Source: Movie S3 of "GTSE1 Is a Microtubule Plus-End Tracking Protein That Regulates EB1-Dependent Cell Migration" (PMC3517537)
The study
The authors tag GTSE1, a protein seen earlier in antibody stainings on interphase microtubule networks, and film it in living cells. They ask how its location relates to microtubules and to EB1, a protein that binds microtubule ends, and what GTSE1 does in cell migration.

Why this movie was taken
It is the control for an EB1 depletion experiment. Human U2OS cells stably express GTSE1-GFP from a bacterial artificial chromosome and were transfected with a control siRNA (CON); the partner movie uses EB1 siRNA. There is one grey-scale panel with several cells in view; brightness is GTSE1-GFP. Microtubules and DNA have no separate marker here. Live imaging was on a DeltaVision system at 37 °C. The printed clock runs from 0 to 30 s over 31 frames, so about 1 s apart. Scale bar 30 µm. The paper's text and figure legend number the movies inconsistently; the identification follows the caption and file order.

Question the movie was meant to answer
Where is GTSE1-GFP in cells given control siRNA, and does its signal move or change over time?

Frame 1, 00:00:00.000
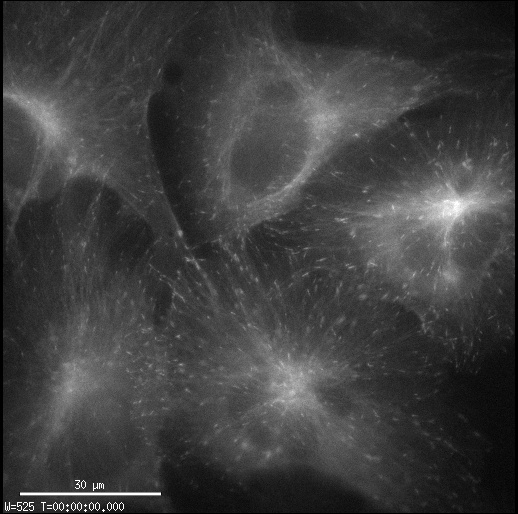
These U2OS cells are in interphase, when microtubules usually radiate from a centrosome beside the nucleus, minus ends anchored there and plus ends exploring the cytoplasm. From other work, plus ends switch between growth and shrinkage, and EB1 binds the freshly added, GTP-like tubulin at growing tips, recruiting partners that leave as the lattice matures. A tip protein therefore forms a short comet that moves while the microtubule grows, because molecules bind in front and dissociate behind. The experiment asks whether GTSE1 rides these ends and whether it needs EB1; here the control siRNA should leave EB1 in place.

At this moment GTSE1-GFP sits in two pools. Short dashes, roughly 1–2 µm long, are scattered through the cytoplasm out to the cell margins, many aligned along rays from a bright focus, as expected of growing plus ends. Fainter GTSE1 lines along these rays suggest weaker binding to the microtubule lattice. The foci are probably centrosomal regions where microtubules crowd together, though cell thickness and haze from out-of-focus signal may add to their brightness. GTSE1 is low in the nuclei, clearest in the upper central cell, where fibres curve around the nucleus. One frame cannot show growth; comets should move outward.

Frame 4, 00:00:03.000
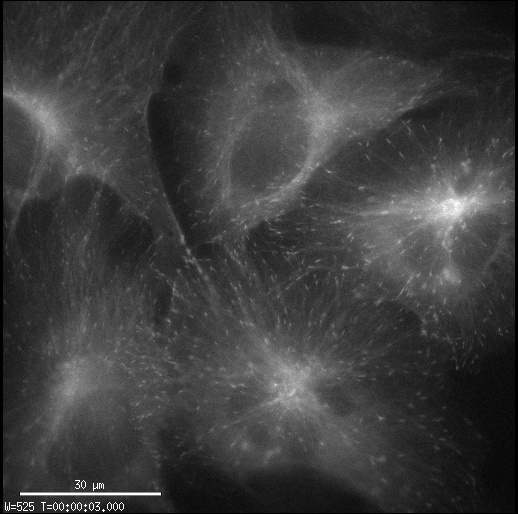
GTSE1 is now seen to track ends that advance: in the cell with the brightest focus, several GTSE1 dashes creep along their own axes, away from that focus and toward the neighbouring cells. The clearest ones move a little under 1 µm in 3 s, roughly 0.3 µm/s, though matching dashes between frames in crowded regions is uncertain. The foci and many fainter lattice fibres hold their places, so the cells are not simply sliding.

This slow, steady, radial movement fits growth of plus ends as tubulin adds to them. Diffusion should not follow the microtubule axis so consistently, and motor-driven cargo often moves faster and reverses. The dashes keep a similar length as they go, which suggests that GTSE1 binds at the new tip while it is lost from older lattice behind, so the comet moves without individual molecules having to be carried. EB1 is probably the recruiter, but only the depletion movie can test that.

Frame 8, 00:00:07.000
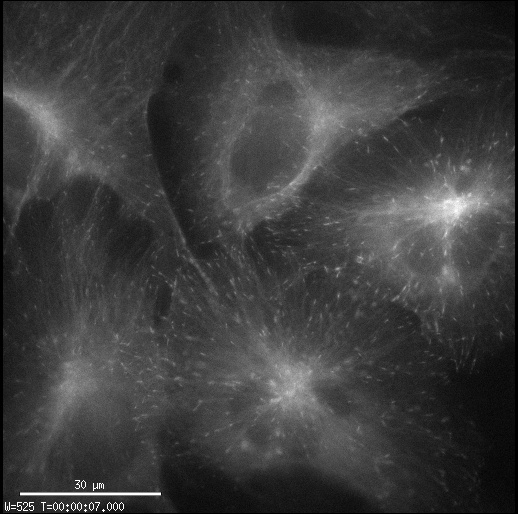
Microtubule growth goes on across these cells, and GTSE1 keeps moving with the ends. Over these 4 s, dashes in the lower central cell continue to shift outward along their rays, while others appear or fade, yet their number and the bright foci change little. That looks like a steady state: some ends start growing, others stop or leave the focal plane, and GTSE1 is probably lost from a tip once it stops adding tubulin. I see no ends clearly shrinking, and GTSE1 would be a poor marker for them.

Not every GTSE1 spot moves. Along the border between the lower central cell and the bright-focus cell, a few bright spots stay nearly in place, and a cluster of parallel dashes persists at the latter's lower margin. Growing ends may be slowing there or arriving one after another along shared tracks. In other migrating cells, plus ends often pause near the cortex or adhesions, but adhesions are unlabelled here.

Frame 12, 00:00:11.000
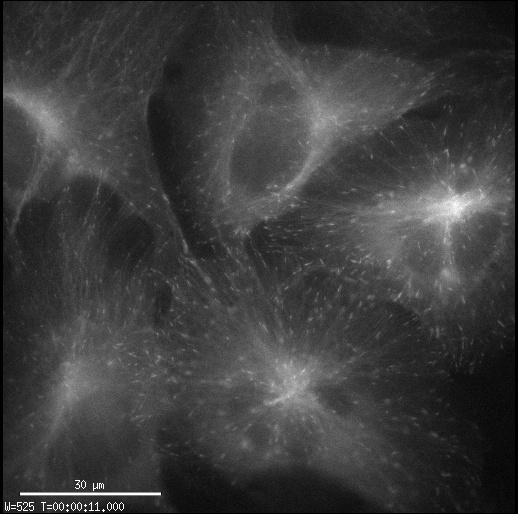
Microtubule growth continues at the same pace, and GTSE1 now highlights a track right beside the centrosomal region of the lower central cell. There GTSE1 lengthens from a short bright dash into a streak roughly 5 µm long, while its outer end creeps away from the focus by a little over 1 µm in 4 s, matching the earlier comet speed. A streak this long is more than one ordinary comet, so several ends are probably growing closely one behind another along a bundle. More GTSE1 on the lattice, or a bundle tilting into focus, could also lengthen it.

The slow GTSE1 spots at the cell border are not permanent: some dim or shift while another brightens nearby. The parallel dashes at the bright-focus cell's lower margin also become shorter and patchier. Both fit turnover of ends at a shared site better than fixed GTSE1 deposits, and the tip-bound pool overall stays about constant.

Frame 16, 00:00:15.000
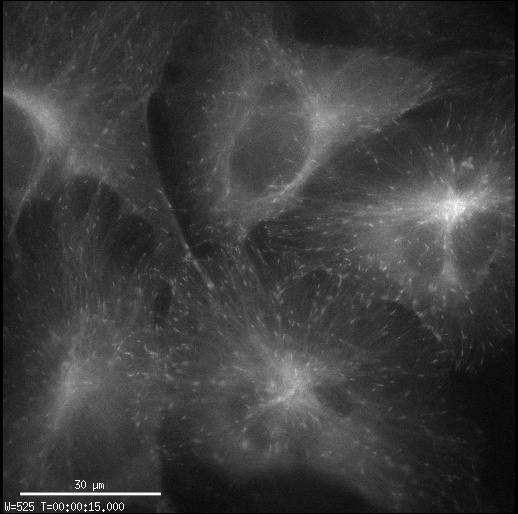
Microtubule ends keep growing, and where the lower central cell meets the bright-focus cell, GTSE1 dashes of different orientation come together. Several join into a small Y-shaped figure that lasts at least a second or two, and others line up along the curved margin facing the bright-focus cell. The Y is probably separate ends crossing or meeting, perhaps from two overlapping cells, rather than a branched microtubule: GTSE1 marks tips best, and without a microtubule or membrane marker I cannot assign each tip to a cell. Ends lined up at the margin could be following the cell edge, or reaching it and slowing.

The GTSE1 streak beside the lower central cell's centrosomal region is now dimmer and less distinct, as expected if a transient train of ends is spreading out, although a focus change could contribute. The bright spots at the bright-focus cell's lower border have also faded, again favouring turnover over fixed deposits. Dashes remain plentiful throughout, so GTSE1 stays on tips under control conditions.

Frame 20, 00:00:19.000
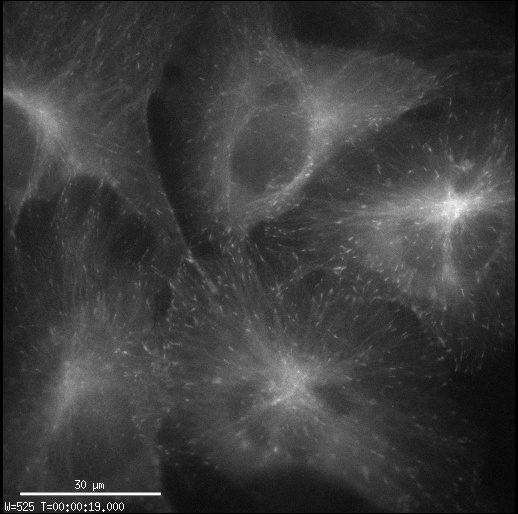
GTSE1 keeps riding growing ends, and the Y-shaped figure has proved short-lived. It holds for about a second, breaks up, and within about 3 s the same patch of border carries a nearly straight, bright dash lying along the margin. That rapid rearrangement supports separate ends crossing or passing close together, and argues against a stable branch, although I cannot follow each arm through the change.

Where the upper central cell tapers toward its neighbours, GTSE1 dashes become brighter and more crowded, probably because several ends arrive together. Just beside them, at the far ends of the bright-focus cell's parallel rays, only the outermost GTSE1 dashes hold their place. The few ends I can follow behind them still advance at about 0.3 µm/s and slow over the last few micrometres. This limit lies roughly 40 µm from the focus, over two minutes of growth at that speed, so it is probably near the cell edge. In differentiating myoblasts, most ends that reach the cortex stop growing and stay close to it through short bouts of growth and shrinkage (PMC1971230); similar capture here is a guess. The overall tip-bound pool still shows no clear change.

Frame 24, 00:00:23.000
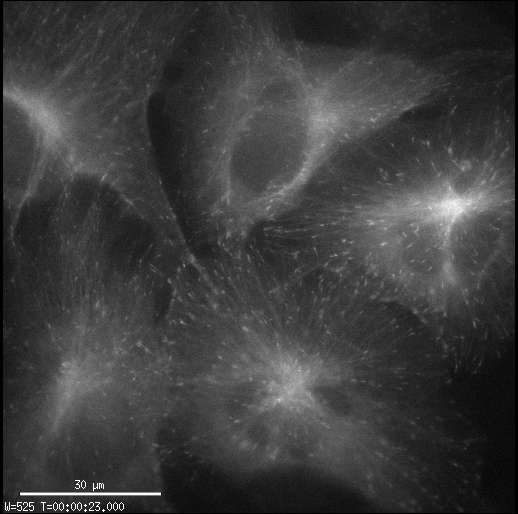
Microtubule ends keep turning over at the cell borders, while GTSE1 remains plentiful on tips elsewhere. The bright dash on the border between the lower central and bright-focus cells thickens into a wedge for a second or two, then breaks into fainter, separate dashes by 23 s. The ends that met there have probably stopped growing and lost GTSE1, or moved apart. The crowd where the upper central cell tapers also thins, so it too was a brief coincidence of arrivals.

The row at the far ends of the bright-focus cell's rays behaves differently. Its outer limit has not moved, although ends growing at the earlier speed would have advanced more than 1 µm, and more dashes now lie along the rays behind it. Those dashes approach at about 0.3 µm/s and slow sharply near the limit. That supports a boundary where growth slows or ends, with new tips following.

Beneath the upper central cell's nucleus, GTSE1 dashes over the curved fibres are only slightly brighter, within the range of earlier seconds. They travel away from that cell's focus, but this is also the direction of the bright-focus cell's rays, so they may be tips growing around the nucleus or tips of an overlapping neighbour.

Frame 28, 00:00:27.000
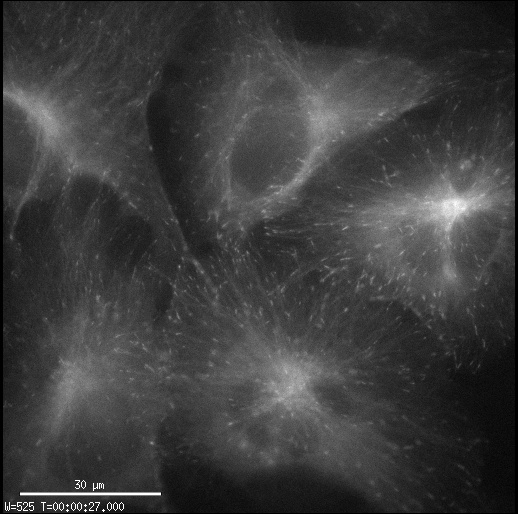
Microtubule growth continues in the same steady state, with GTSE1 still on many tips and no clear change in their overall number or in the centrosomal foci. Between the lower and upper central cells, GTSE1 dashes become more numerous for a second or two, but their combined signal does not recover from the earlier thinning, so this looks like chance variation in arrivals, not a return of the crowd. On the upper side of the bright-focus cell, dashes of different orientation now form a small angular figure. This resembles the earlier Y and probably again reflects separate ends crossing.

The row at the far ends of the bright-focus cell's rays still has the same outer limit, although its individual dashes change in brightness and spacing. Ends behind it keep closing the gap, which strengthens the idea of a boundary where tips slow or stop while others follow.

A bright GTSE1 spot beside the lower central cell's focus fades. It had stayed within about 1 µm of the same place since before the long streak formed there, so it was not one steadily growing end. It may have been a stalled end, a crossing of fibres, or a site that several ends passed in turn, and a focus change could also dim it.

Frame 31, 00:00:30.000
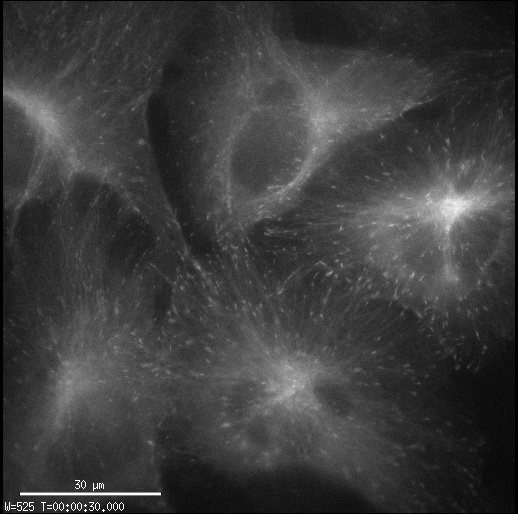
Microtubule ends are still growing and turning over, so GTSE1 stays in the same steady state to the end of the movie. The angular figure on the upper side of the bright-focus cell has broken up into separate dashes within 3 s, as the Y did, which again favours passing ends over a stable branch. Along the curved margin between the lower central and bright-focus cells, GTSE1 dashes again line up, now with a bend at the crest. Ends probably keep being guided or slowed there, although a slight focus change may sharpen some of them.

The row at the far ends of the bright-focus cell's rays keeps its outer limit. It brightens for about two seconds as another end arrives from behind, then dims again by 30 s. GTSE1 therefore stays detectable where ends have nearly stopped, perhaps because they still grow in short bouts or are quickly replaced.

Over 30 s, GTSE1 remains on many moving tips, with weaker signal along the lattice. That is the expected control behaviour with EB1 present, but whether EB1 is required can only be judged from the depletion movie.

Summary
These interphase U2OS cells keep a radial microtubule array that constantly renews its ends, and GTSE1 marks that growth. From other work, EB1 binds fresh tubulin at growing plus ends and recruits partners that leave as the lattice ages. Here GTSE1 behaves like such a partner. At 0 s it forms short dashes out to the cell margins, with weaker signal along fibres and bright foci that are probably centrosomal. Dashes advance along their own axes at about 0.3 µm/s throughout, about four in five or more of them outward around the two clearest foci, while foci and fibres stay put. Near 11 s a streak beside the lower central cell's focus probably reflects several ends growing in file; it weakens by 15 s, leaving a spot that holds its place until about 24 s. From 14 to 30 s, ends meet in Y-shaped or angular figures that break up within seconds. At the far ends of the bright-focus cell's rays, the outer limit is fixed from about 4 s, and ends slow as they approach it. Tip-bound GTSE1 shows no clear overall change.

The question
In control cells, GTSE1-GFP sits mainly on short comet-like dashes, more weakly along microtubule-like fibres and around the foci, and is low in nuclei. Individual dashes move, appear and fade, but the overall pattern and speed stay steady for 30 s. The movie answers this clearly for location and motion. It answers only partly that the dashes are growing plus ends, because microtubules and EB1 are unlabelled; in the authors' two-marker movie, similar GTSE1 dashes do sit at the ends of tubulin-labelled fibres. This control alone cannot show whether EB1 is needed. In the EB1-depletion movie fibres remain, but the same tracking finds only 24 steadily moving dashes against about 1,250 here, which supports a need for EB1. The fields differ, and neither movie measures EB1 levels.

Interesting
First, ends on the bright-focus cell's rays advance at about 0.3 µm/s, slow to about 0.2 µm/s within roughly 4 µm of a fixed limit, and almost stop there, yet GTSE1 stays visible. In myoblasts, most ends reaching the cortex stop growing and are held there (PMC1971230). I am fairly sure of the slowing, less of its cause, and only a few ends were followed. Imaging with membrane, adhesion and tubulin markers, then tracking each tip, would test this.

Second, GTSE1 dashes line up along the curved border between the lower central and bright-focus cells throughout. Below it, most tips travel away from the lower cell's focus; along and above it, most travel away from the bright-focus cell's. The two arrays may therefore meet there, with the border guiding or stopping ends. My confidence is moderate, because cells may overlap. Labelling one cell of each pair, or comparing free edges with contacts, would separate these options.

Third, GTSE1 dashes move over the curved bundle beneath the upper central cell's nucleus, without a lasting increase. New microtubules may grow along older ones there, but the dashes could belong to the overlapping bright-focus cell, whose rays run the same way. My confidence is low. Tubulin and EB1 imaging through depth would show whether tips follow existing fibres.

